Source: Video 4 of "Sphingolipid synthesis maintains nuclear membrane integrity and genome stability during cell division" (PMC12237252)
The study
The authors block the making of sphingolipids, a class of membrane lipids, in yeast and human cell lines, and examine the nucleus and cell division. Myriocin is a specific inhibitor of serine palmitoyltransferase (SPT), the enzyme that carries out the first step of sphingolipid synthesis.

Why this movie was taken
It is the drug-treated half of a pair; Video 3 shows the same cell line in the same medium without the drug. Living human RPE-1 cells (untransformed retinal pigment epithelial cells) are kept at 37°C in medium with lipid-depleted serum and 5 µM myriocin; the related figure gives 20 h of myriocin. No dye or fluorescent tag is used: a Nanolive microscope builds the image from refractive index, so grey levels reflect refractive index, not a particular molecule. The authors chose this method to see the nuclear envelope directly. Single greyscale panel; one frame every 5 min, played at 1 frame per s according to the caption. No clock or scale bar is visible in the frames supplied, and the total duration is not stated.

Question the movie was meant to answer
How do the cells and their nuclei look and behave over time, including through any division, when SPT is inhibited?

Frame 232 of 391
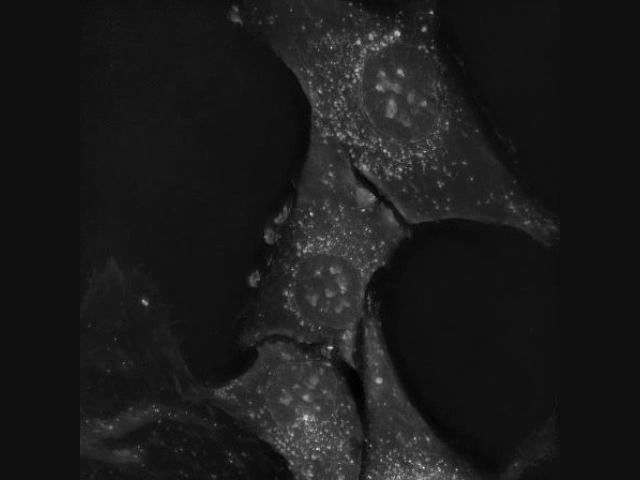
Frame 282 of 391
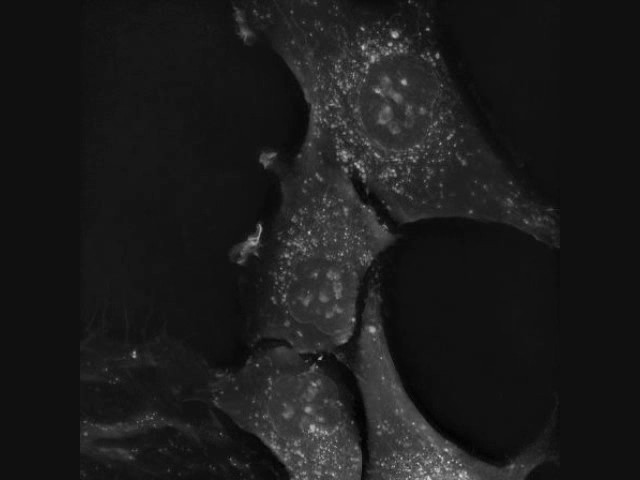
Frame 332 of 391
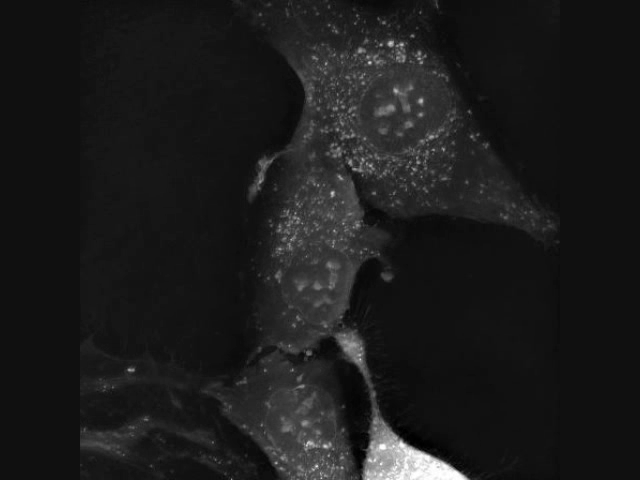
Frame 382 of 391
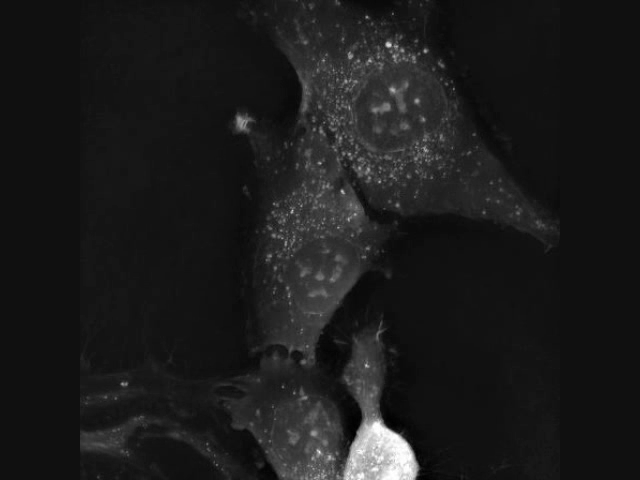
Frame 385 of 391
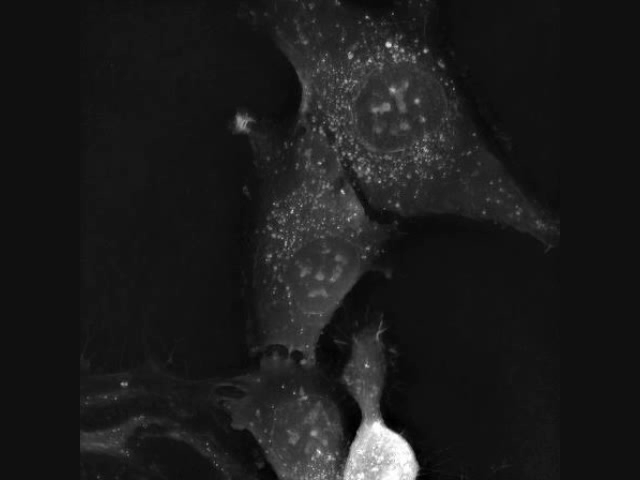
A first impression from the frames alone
Daughter nuclei rebuild with a fairly smooth outline, then become scalloped and lobed, then largely recover. Seen: the upper daughter's rim is round-oval at 220-242, gains a bump and scallops toward its sister at 253-286, shows a notch and lower lobe at about 308, and is nearly oval by 363-385. The lower daughter's rim is also notched in an overlapping period. The undivided neighbour stays oval in the same drug and medium. Established: a defect of post-mitotic assembly would be expected to show from the start, whereas early-G1 nuclei expand quickly and import lamins and membrane. Inference: the sensitive step under SPT inhibition may be nuclear expansion rather than envelope resealing, for example a transient mismatch between membrane area and volume or a weakly attached lamina. Deformation by neighbouring cells, or normal early-G1 remodelling, remain possible.

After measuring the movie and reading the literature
One treated daughter nucleus dents, then partly smooths
After one division without sphingolipid synthesis, one new nucleus grew a clear dent that later faded, but its sister was already irregular when first visible, so the film does not show that the fault comes from later growth and not from how the nuclei were first built.

What cannot be tested comes first. The movie cannot show whether these nuclei closed smooth: before about frame 190 their rims are hidden. It follows one division in one plane, without a marker or a matched untreated replicate. It therefore cannot show that nuclear expansion, and not envelope assembly, is the step that needs sphingolipid synthesis.

The file holds 40 distinct images, each shown ten times. In 1 of 2 daughters, the upper one, the described sequence is roughly there. Its rim folds into a notch facing the sister, clearest at frames 261-301. Repeated traces with varied starting outlines give block medians of 1.4 pixels (frames 201-250), 2.9 (251-310), 1.5 (311-360) and 1.3 (361-390). The undivided neighbour has 0.6 and the control 1.1. The middle dent exceeds both. Deepening from the early block is likely, not secure (P=0.08). A dent of at least 2.5 pixels appears in 2 of 5 early images but does not differ from control (P=0.22), which goes against my earlier view that it was there from the start. Recovery is partial: the tip ends tapered.

The lower daughter does not fit. It shows lobes or folds when first visible at frame 191 and is blurred or indented by a vesicle cluster soon after; its recovery could not be measured. The authors' own 60-min outline, by eye near frame 221-230, is notched on both nuclei.

The order repeats in 0 of 3 other movies. In treated Video 2, 1 of 2 daughters is lobed in the first image after anaphase (solidity 0.939) and improves unevenly; the other rounds up. In untreated Video 1, neither starts lobed, but 1 of 2 later dips to 0.968, so mild late indentation occurs without drug. Video 3 shows no strong notch through a faint rim.

The paper already reports the abnormal daughters and attributes them to assembly (Fig. 8; Discussion). In favour of the reader, its Fig. 7 shows abnormal nuclei in lipid-depleted cells held in G2, which enlarge without dividing, so an expansion defect is possible in general. The notches face a midbody-like particle and a vesicle cluster, which fits local pushing but was not tested. Lobulated G1 nuclei from faulty reassembly are known for YB-1 loss and TPX2 excess.

What remains new is small: in one nucleus a dent was deepest about 80-110 min after cleavage, at 5 min per image, and then faded. Many treated and untreated divisions in 3D with an envelope marker would decide it.

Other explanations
1. Local pushing or ordinary early-G1 remodelling makes the later upper dent (about 50%, compatible with the best explanation). For: dents face the sister and midbody-like particle or the vesicle cluster; the cell is spreading and a neighbour rounds beside it; 1 of 2 untreated Video 1 daughters falls from 0.983-0.985 to 0.968-0.973 without drug, circularity 0.90 to 0.75; a Fig. 8g untreated daughter seems to have a cleft at 30 min absent from its 60-min outline. Against: that cleft may be a cell overlap; the geometry was not tested against chance; no cytoskeletal marker.

2. First reader: assembly is spared and nuclear expansion fails (about 15%). For: 1 of 2 daughters follows the order; the upper dent is larger in the middle block (P=0.08); Fig. 7f-h shows LD-FBS cells arrested in G2, which expand without dividing, with about a third abnormal nuclei, rescued by DHS or Sph, so expansion can be sensitive. Against: lower daughter; Video 2; traced upper area shows no burst around the dent (about 4200-4500 px squared), although a projection is not volume.

3. Focus or tracing artefact (about 10% for the middle dent; about 40% for the early one). For: 1-3 px image-to-image flicker. Against: continuous rim through the notch in successive images; jitter-stable at u26, u28, u29.

4. No drug effect in this particular division (cannot be excluded): no matched replicate; Fig. 8f distributions overlap.

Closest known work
Nearest: PMC12237252 (opened), the source: same movie, same lobed daughters, same drug. Left as new: only the time course in one nucleus (dent deepest roughly 80-110 min after cleavage, then shallower), not given in the passages or figures viewed.

PMC4350100 (passages): YB-1 knockdown in HeLa gives lobulated G1 nuclei through microtubules at mitotic exit, reduced by low nocodazole. Same shape class; no lipid step.

PMC7072206 (passages): excess TPX2 in RPE-1 gives doughnut nuclei around persisting microtubules, Golgi adding hindrance. Same cell line; different cause and severity.

PMC10308086 (passages): nuclei are round just after mitosis and acquire other shapes by accumulated deformation; general account, no lipid defect.

Search openings only, not opened: PMC11239909, PMC13256006. No paper found giving daughter-nucleus shape against time under SPT inhibition (searches 13, 14, 30-32, 39).

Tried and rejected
My first statement that the upper dent is present at the start at the same place: after jitter testing downgraded to suggestive (2 of 5 images; not above control). Whole-outline traces jumped to vesicles or the cell edge; lower nucleus failed after f301. Whole-outline solidity and concavity: noise 2-4 px, neighbour ellipses misplaced, redone in checks. Video 3 rim too faint for full outlines; arcs only. Video 2 nuclei at the image border not scored. Midbody-facing geometry: not tested against chance. Nuclear volume, membrane area and drug dependence: cannot be run from single-plane movies with one division per condition.

